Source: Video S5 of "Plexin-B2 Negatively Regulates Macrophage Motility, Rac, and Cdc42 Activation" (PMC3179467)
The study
The authors compare macrophages from mice whose immune system was rebuilt with wild-type or Plexin-B2-deficient (Plxnb2 −/−) fetal liver cells, testing cytokine secretion, phagocytosis, adhesion, movement and small GTPase activity.

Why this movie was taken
It is the wild-type example of an in vitro scratch (wound) assay; a separate movie shows Plxnb2 −/− cells. Macrophages grown from bone marrow were seeded at 1×10^6 on 12-well glass or plastic plates in complete DMEM (with 10% serum) and rested overnight. A strip of the cell layer was then scraped away with a 200 µl pipette tip. Single greyscale transmitted-light view on an inverted microscope; no fluorescent marker is described. The methods give one image every 10 min for 24–48 h, at four points per scratch; at that interval the 145 frames would span about 24 h, but no clock is printed. No scale bar is visible in the frames supplied.

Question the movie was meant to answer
How do wild-type macrophages behave around the scratch, and how does the cell-free area change, if at all, over time?

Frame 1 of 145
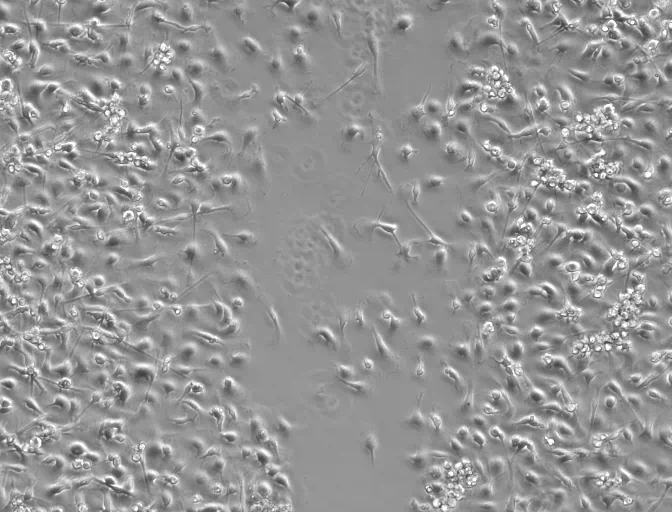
These are mouse macrophages grown from bone marrow, which adhere and crawl as individuals rather than as a junction-bound sheet. In macrophages generally, Rac- and Cdc42-driven actin assembly pushes the front outward, adhesions grip the substrate, and Rho-driven myosin contraction retracts the rear. Plexin-B2, a semaphorin receptor, can signal to these GTPases, so this wild-type culture sets the baseline for the knockout. The scratch removes neighbours on one side, giving edge cells free substrate; cells could fill it by random dispersal, directed crawling, spreading or division, which a change in gap area alone would not separate.

At the start, two crowded populations flank a sparsely occupied strip with ragged edges, as expected of cells not tied into an epithelium. The macrophages are already attached and varied in shape: some compact, others spindle-like or drawn into long thin processes, suggesting differing polarity and adhesion. Clusters of rounded, phase-bright cells sit among the spread ones, probably weakly attached or dying cells. Scattered cells, several elongated or branched, already occupy the strip; they either survived the scrape or entered before imaging. Faint, ring-like traces there are probably remnants of removed cells. One frame cannot show who is moving or in which direction.

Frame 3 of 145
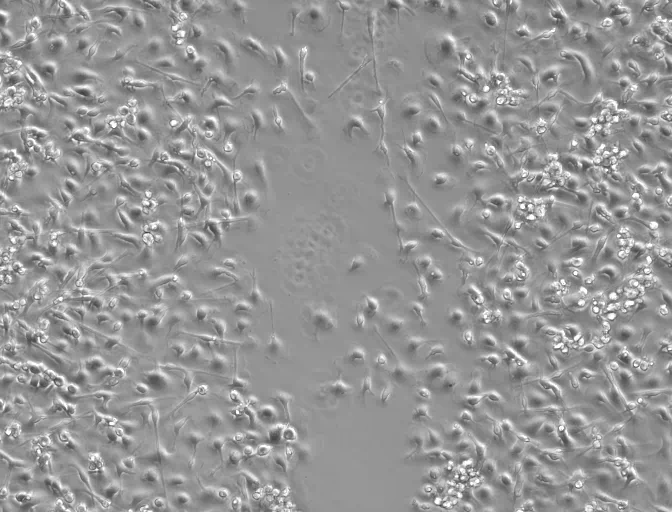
The macrophages are already crawling and reshaping individually, but neither flank has advanced as a front over these two intervals (about 20 min if the stated 10-min spacing applies). Many shift by roughly a body length or more between frames, so identities are often uncertain. In the strip, a branched cell loses side processes and becomes a thin spindle, consistent with fast actin-driven protrusion combined with myosin-driven retraction. A long process beside the right-hand population persists, suggesting more stable adhesion there.

The strip's lower part becomes emptier as a lone cell disappears from its starting place, while other cells regroup above it. So far this looks more like local wandering than one-way invasion, though two intervals cannot exclude a weak bias. The bright, rounded clusters change outline, and some shift; they are probably loosely attached and may be tugged by neighbours. The faint rings stay fixed, supporting their reading as remnants on the substrate.

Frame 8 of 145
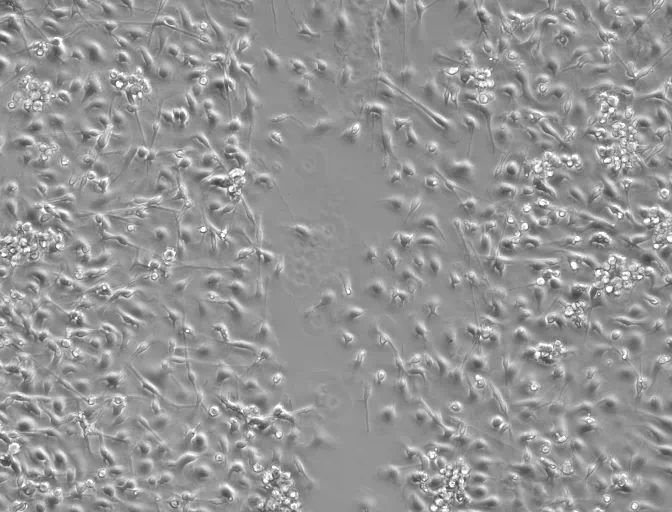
The macrophages are now occupying the strip as individuals, unevenly and more from the right-hand population than the left. Over about 50 min at the stated interval, separate cells fill much of that side of the middle and lower strip, narrowing its open lower part. The left population also fills the thin fringe along its own margin, but its cells spread less far into the strip. This net gain modestly strengthens the case for invasion over the purely local wandering suggested earlier, but random crawling out of a crowded flank would also give inward drift, so it doesn't demonstrate attraction to the gap.

The entering cells stay separated and vary from compact to spindle-shaped, consistent with each running its own protrusion–retraction cycle. The long process beside the right-hand population lasts several frames and is then lost or remodelled, so its adhesions were probably only temporarily stable. Rounded cells on the right regroup from a chain into clumps, supporting weak attachment; crawling neighbours may be pulling them. One macrophage now lies beside the faint remnants, but uptake is not visible.

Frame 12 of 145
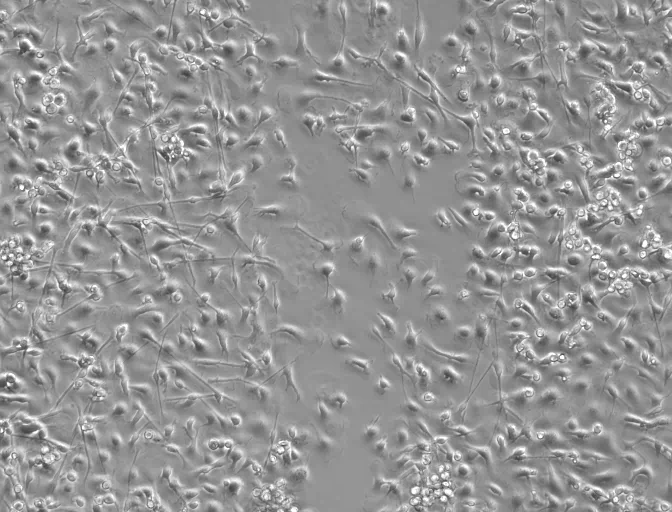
The macrophages are now dispersing across the strip rather than advancing from its edge. Over these four intervals (about 40 min at the stated spacing), separate cells come to lie across the middle of the formerly open channel, while a nearly bare patch opens behind them beside the right-hand population. This qualifies my last note: the right-hand gain was partly redistribution, because cells leaving that margin were not immediately replaced. Without junctions, one cell's departure need not pull followers along. Whether these cells sense the gap or are simply less obstructed there remains unresolved.

In the upper strip, more cells gather and several stretch across the gap, perhaps through protrusion at one end while the rear stays attached. A long oblique cell beside the right-hand flank keeps roughly its position, so adhesion lifetimes probably vary widely. The bottom of the strip remains mostly open. Rounded clusters within the right-hand population break up and regroup, further supporting weak attachment.

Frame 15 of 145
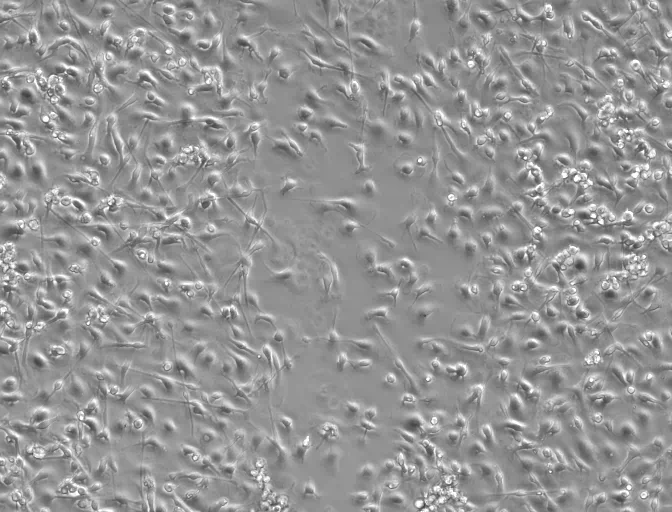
The right-hand macrophages are loosening their margin and refilling the patch left bare earlier. Separate cells now occupy its upper part, while a smaller opening remains lower down. Replacement therefore does occur, about 30 min later at the stated spacing, but cell by cell, as expected without junctions to pull followers along. The left margin has hardly advanced, and several of its cells lie stretched along the edge rather than into the gap. The open space now lies mainly beside that margin.

A few cells also occupy the previously empty bottom of the strip. The macrophages are filling the gap quickly at this stage: about two and a half hours after the start at the stated spacing, the strip holds roughly twice as many cells as at first and its bare area has about halved. That fits net dispersal from crowded to sparse areas but still doesn't require gap sensing.

One oblique cell in the lower strip holds its place throughout, whereas the long, V-shaped processes near the right flank are lost, again suggesting uneven adhesion lifetimes. Curved cells now lie against the faint remnants, perhaps probing them; uptake isn't visible.

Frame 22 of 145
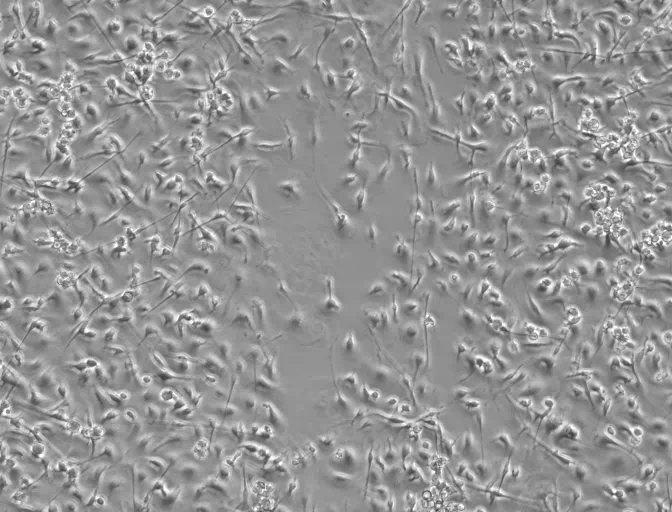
The macrophages stop gaining ground over these seven intervals (about 70 min at the stated spacing): the gap first narrows slightly, then reopens as cells leave the channel beside the left population. That channel ends emptier than it began, although cells now lie across the bottom of the strip and join the two flanks there. Beside the right-hand population, cells refill the upper part of the bare patch, but open ground shifts farther down the same margin rather than disappearing. Arrivals are thus offset by departures, which fits weakly biased or random crawling better than steady invasion. The left margin still barely advances.

In the middle strip, one macrophage keeps its body in nearly the same place for the last few frames while trailing a long, thin process; its rear adhesions have probably failed to release. The curved cells beside the faint remnants have gone, yet the remnants persist, so this contact brought no visible clearance.

Focus shifts in the last two frames, so the sharper processes and duller rounded clusters need not mean elongation or death.

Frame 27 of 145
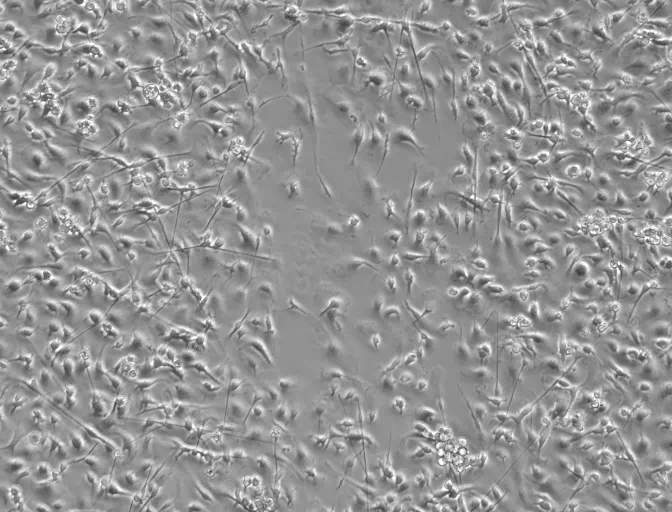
The macrophages are slowly filling the scratch from its lower end, while the upper and middle strip mostly turns over. Separate cells now occupy much of the lower channel that was bare about 50 min ago at the stated spacing. Cells crossing the bottom probably supply some of these, so the open area is shrinking lengthwise as well as from the right. The left margin still barely advances. This modestly strengthens the case for net dispersal into sparse areas, but not for gap sensing.

At the top, elongated cells and processes form a nearly continuous bridge, perhaps by gripping the substrate or one another. The long process in the upper strip persists, but the compact cell at its lower end now appears separate; my earlier reading of a trapped rear is therefore uncertain, and the process may belong to the spindle cell above.

Near the lower right margin, rounded cells gather into a tighter clump that shifts upward, again suggesting weak attachment. The faint remnants remain.

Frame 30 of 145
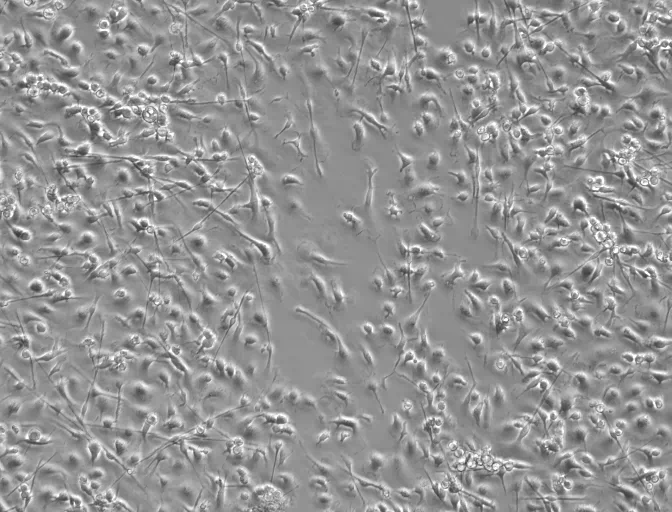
The macrophages are now occupying the middle of the left-hand channel, the part that had stayed most open. Over about 30 min at the stated spacing, several separate cells come to lie there, some spread and some spindle-shaped, and they break the channel into smaller gaps. Elongated cells also gather along the left margin, but that edge still isn't advancing as a front. Most of the newcomers can't be traced to either flank, so this supports dispersal into sparse areas without showing where they came from.

Elsewhere, the cells give up ground. The bridge at the top loses its right-hand end and a bare patch opens there, while its remaining part still spans much of the strip; some of those contacts were temporary and others are holding. The long process in the upper strip shortens at its lower end and now looks like part of a spindle cell, consistent with contraction pulling in an extended end.

In the left flank, a large rounded cell with internal vesicles stays put while bright neighbours regroup around it. It could be a macrophage filled with engulfed material or a swollen, dying cell; no uptake is visible.

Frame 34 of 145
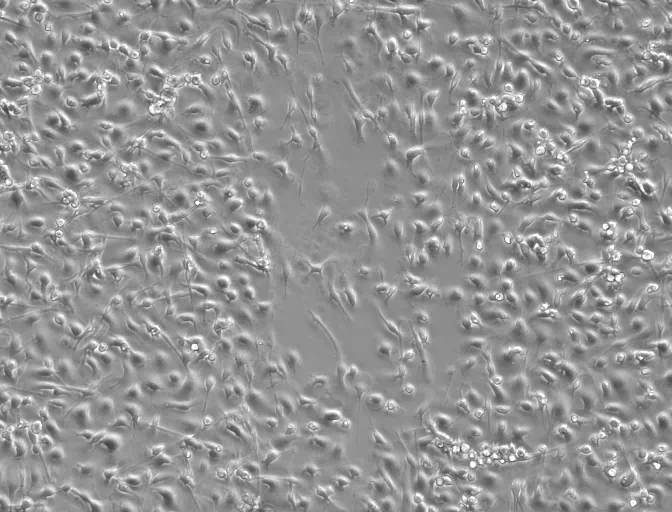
The macrophages keep redistributing over these four intervals (about 40 min at the stated spacing), with little net closure. Separate cells refill the bare patch at the upper right and much of the small opening at the right margin, while another bare area widens across the upper-middle strip. The left channel gains some branched and spindle-shaped cells but stays open lower down, and its margin remains nearly fixed. Gains balanced by departures fit individual crawling with at most a weak net bias into free space.

At the right margin, a long vertical process lasts for the first intervals, then shortens to a small spindle and is lost, consistent with adhesion release and myosin-driven retraction. The oblique cell in the lower strip stays nearly in place, so adhesion lifetimes still differ.

The rounded cells near the lower right spread from a clump into a row, while clusters farther up fragment and regroup, probably tugged by crawling neighbours. Focus varies, so fewer sharp processes in the left flank need not mean retraction.

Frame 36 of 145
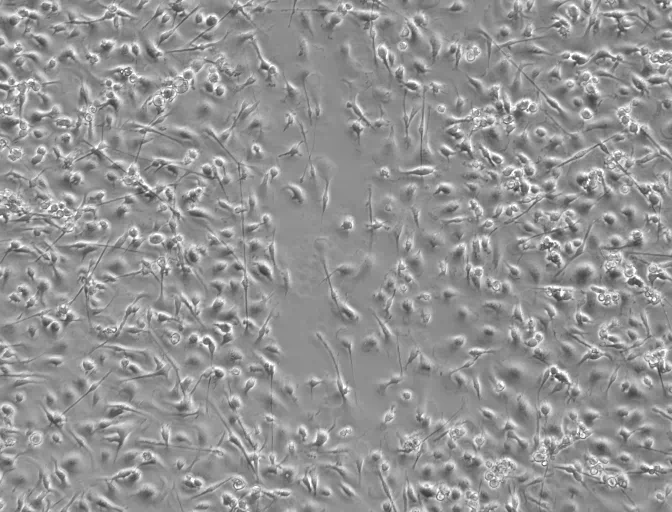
The macrophages keep exchanging places over these two intervals (about 20 min at the stated spacing), and the scratch closes little. Several separate cells, one of them branched, enter the opening beside the lower right margin, but the upper-middle strip stays bare and the left channel remains open, with its margin still nearly fixed. These small gains again fit dispersal by individual crawling, with no visible coordinated advance.

In the middle strip, the branched cell beside the remnants is replaced by a long spindle with a thick lower end. If it is the same cell, it has probably withdrawn its side processes and polarised along one axis. The oblique cell below keeps its shape and nearly its place, so its adhesions are unusually durable.

The row of rounded cells at the lower right splits into separate clumps, further supporting weak attachment. A focus change sharpens thin processes and dulls these clusters, so the many long processes now visible in both flanks needn't mean sudden elongation.

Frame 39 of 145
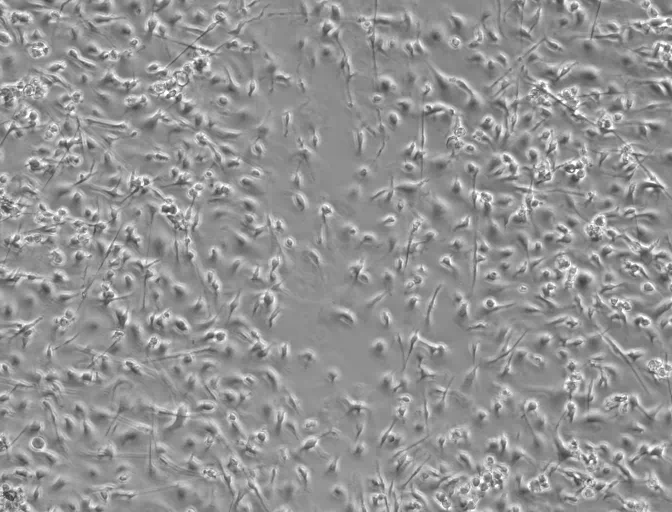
The macrophages keep swapping places, with a small gain in the middle of the scratch, where several separate, mostly compact cells now lie scattered across the channel. The upper-middle strip and a lower-middle patch stay largely bare, so over about 30 min at the stated spacing this is again local turnover, with weak net filling at most.

The lower oblique cell disappears from its place by the second interval, so its adhesions were long-lived but not permanent. The thick-ended spindle beside the remnants persists for two intervals and is then gone; a compact cell nearby may be the same macrophage after its tail retracted, but I can't trace it. Beside the right margin, one vertical process persists, while a short spindle farther into that flank probably lengthens more than twofold in the last interval, suggesting fast protrusion or a rear left anchored.

Rounded cells in the right flank join into a chain, then break into clumps again, some beside a long oblique process, perhaps caught on it. The remnants remain.

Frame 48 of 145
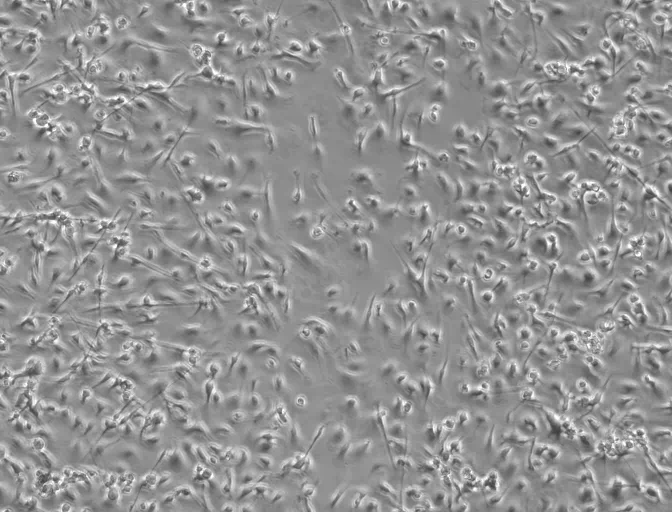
The macrophages are now filling the lower half of the scratch while the upper half stays sparse. Over about 90 min at the stated spacing, separate compact and spindle-shaped cells come to lie across the lower-middle patch, and the old left edge there is becoming hard to pick out. That blurring fits mixing by individual crawling rather than an advancing front. Higher up, the strip gains a few cells but remains open, and a bare area lies beside its upper right margin, so departures still offset arrivals. The filling therefore remains local, with a modest net gain, and its cause (gap sensing, random dispersal or division) is unresolved.

In the upper strip, a long vertical process persists for several frames and is a much shorter spindle by the end, probably through rear release and myosin-driven contraction. The vertical process within the right flank also shortens and is then lost, so its adhesions were temporary. Rounded clusters there keep joining and splitting, without visible uptake by neighbours.

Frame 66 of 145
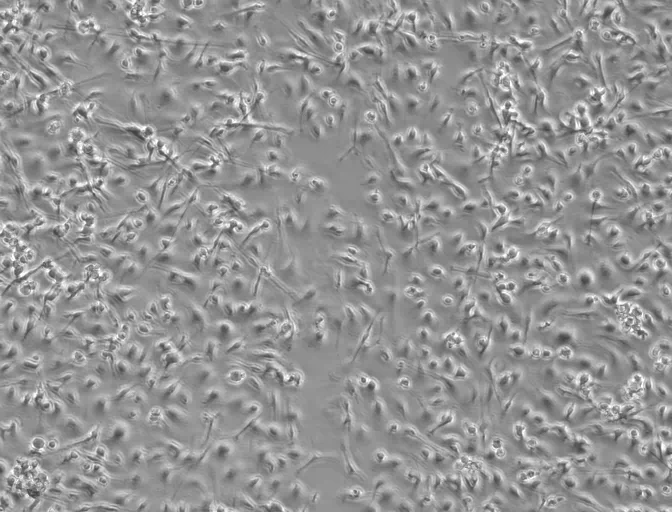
The macrophages have now narrowed the scratch clearly, mainly by populating its upper part, but they do not hold all the ground they gain. Over about three hours at the stated spacing, the broad upper opening persists at first, then separate cells fill its top and right side late in the interval, leaving a smaller bare patch. Meanwhile the lower strip, which I described as filling, partly reopens and ends as a narrow channel beside the left population. That filling was therefore reversible.

Both flanks now grade into the former gap, and its left edge is less distinct. This longer trend strengthens the case for net dispersal from crowded to sparse substrate, with individual crawling causing the reversals. Gap sensing and division remain untested, since cells can't be traced between these frames.

In the right flank, rounded cells break apart and regroup, ending as a dense rosette; another forms at the lower left. They probably adhere to one another better than to the substrate, though dying cells gathered by neighbours could look similar.

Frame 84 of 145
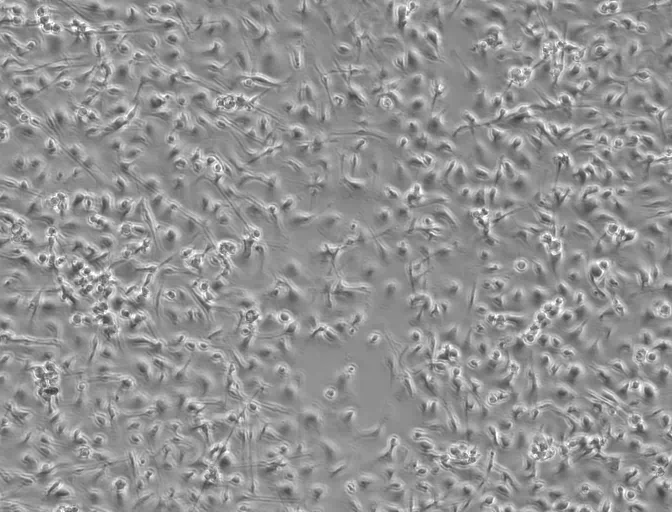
The macrophages have stopped gaining ground: over about three hours at the stated spacing, arrivals into the scratch are balanced by departures, and the strip ends about as populated as it began. Open ground in the lower half shifts toward the right population and then lies on both sides of a few central cells. The upper and middle strip, already thinly occupied, reopens partway through before separate cells, some branched, refill it. Cells also span the bottom, leaving one main bare patch in the lower-middle strip. This wandering opening fits individual crawling; a junction-bound front would be expected to hold its gains. The halt also shows that being beside open ground is not, by itself, enough to keep drawing cells in at a visible rate.

In the right flank, several cells align along a long oblique strand that lasts roughly the final hour, probably through shared adhesions or contact guidance. The dense rosette there holds together for nearly two hours while shifting to that flank's far edge, then loosens; the lower-left one, if traced correctly, persists, drifts upward and shrinks. Cluster cohesion can therefore outlast many rounds of movement by the surrounding cells. Uptake by neighbours isn't visible.

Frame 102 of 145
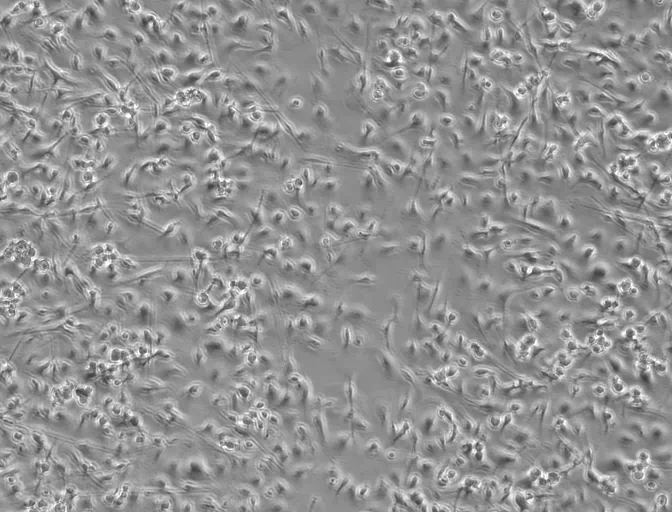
The macrophages are still not gaining ground: over about three hours more at the stated spacing, bare areas shift up and down the strip instead of disappearing. Separate cells fill most of the lower-middle patch during the first half, while a new opening appears in the upper strip. That opening then partly refills, and the lower-middle strip thins again by the end, leaving scattered, often spindle-shaped cells between two still denser flanks.

This plateau gives no sign of strong attraction to the gap, though a poorly adhesive surface could hide one. The cells rearrange almost completely from one frame to the next, so free mixing might be expected to even out their density by now; frequent turning, cohesion within the flanks or a less adhesive scraped surface may be slowing it. The movie doesn't separate these.

In the left flank, the large loose cluster breaks up early, and compact rosettes are present there later, including one at the far edge that probably lasts more than an hour. Cohesion among rounded cells therefore seems variable, and uptake still isn't visible.

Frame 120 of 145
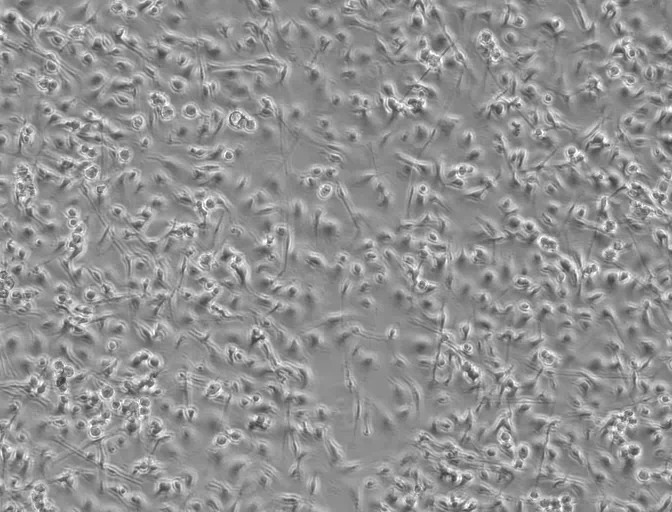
The macrophages are slowly evening out their density again, so the plateau I described was probably a pause. Over about three hours at the stated spacing, bare ground first shifts among the middle, upper and lower strip. By the end, separate, mostly compact cells lie across the middle, joining the flanks there, while the upper strip is only thinly occupied. The main opening is now low in the strip; it widens partway through and stays sparse for roughly the last hour. Partial filling with repeated reopening again fits individual crawling with a weak net bias, without showing gap sensing.

The few cells in that lower opening end up long and thin, several drawn out along the strip. They may extend further without neighbours, or have rears that release slowly.

In the right flank, rounded cells gather into dense rosettes midway, which then loosen into smaller clumps among spread cells. Their clustering is therefore reversible, but this doesn't show whether the members are alive, because crawling neighbours could also pull dead cells apart; no uptake is visible.

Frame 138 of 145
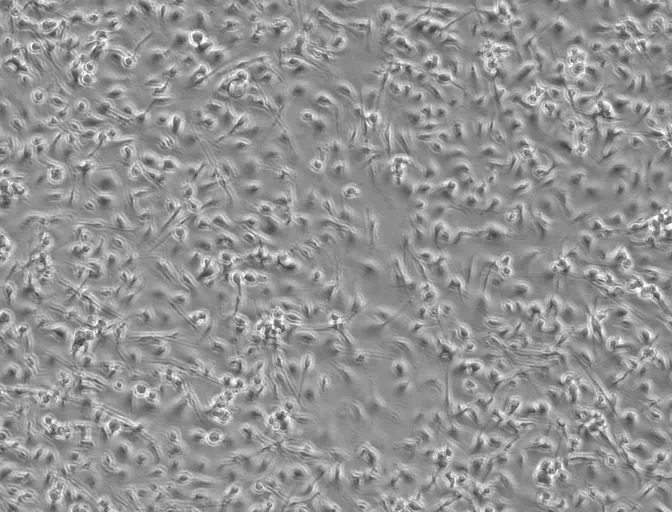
The macrophages have nearly erased the scratch as a distinct zone, though some of it still hasn't filled. Over about three hours at the stated spacing, cells populate the left-hand half of the old strip almost completely, while the half nearer the right population gains little. Open ground keeps shifting along the strip and ends as a narrow, broken lane through the middle, now lying nearer the right-hand population, plus a sparse patch lower down. The side that advanced less at first has therefore caught up, so the early asymmetry was not a fixed difference between the flanks. A smaller gap also opens within the right-hand population, so cells leave transient bare spots there too, but the flank stays far fuller than the lane. This fits individual crawling evening out density, without proving gap sensing.

The lower patch now holds mostly compact, scattered cells instead of the long, thin ones there earlier. Elongation therefore isn't a fixed response to lacking neighbours, as I had suggested it might be.

In the left flank, a large rounded, vesicle-filled cell stays intact while drifting slowly upward, probably carried or tugged by crawling neighbours. Rounded clusters in the right flank still form and regroup, again without visible uptake.

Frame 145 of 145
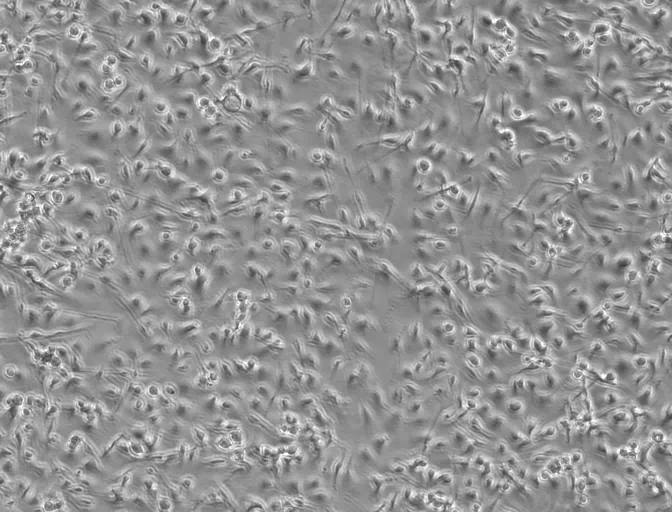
The macrophages end the recording as a mixed, still-turning-over population, with the scratch reduced to a thin, broken lane rather than closed. Over about 70 min at the stated spacing, separate cells occupy much of the sparse lower patch, and elongated cells come to lie across the middle of the lane, while bare ground persists above and below them. The opening in the right-hand population also fills as other small gaps appear there, supporting its reading as ordinary turnover; the lane itself remains several times barer than either flank.

The vesicle-filled cell in the left flank stays intact but now drifts slightly back down, so my note of upward drift described no lasting direction; it is probably tugged passively. Rounded cells gather near that flank's far edge, while a rosette closer to the gap loosens, with no visible uptake.

Overall, these wild-type cells populate the gap by individual, reversible crawling, and the strip ends at roughly four-fifths of the flanks' density. Net dispersal down a density difference is the simplest reading, but neither flank visibly thinned as the strip filled, so the extra cells probably also came from outside the view, from rounded clusters that spread, or from division. Gap sensing and division remain untested, and any role for Plexin-B2 requires comparison with the knockout.

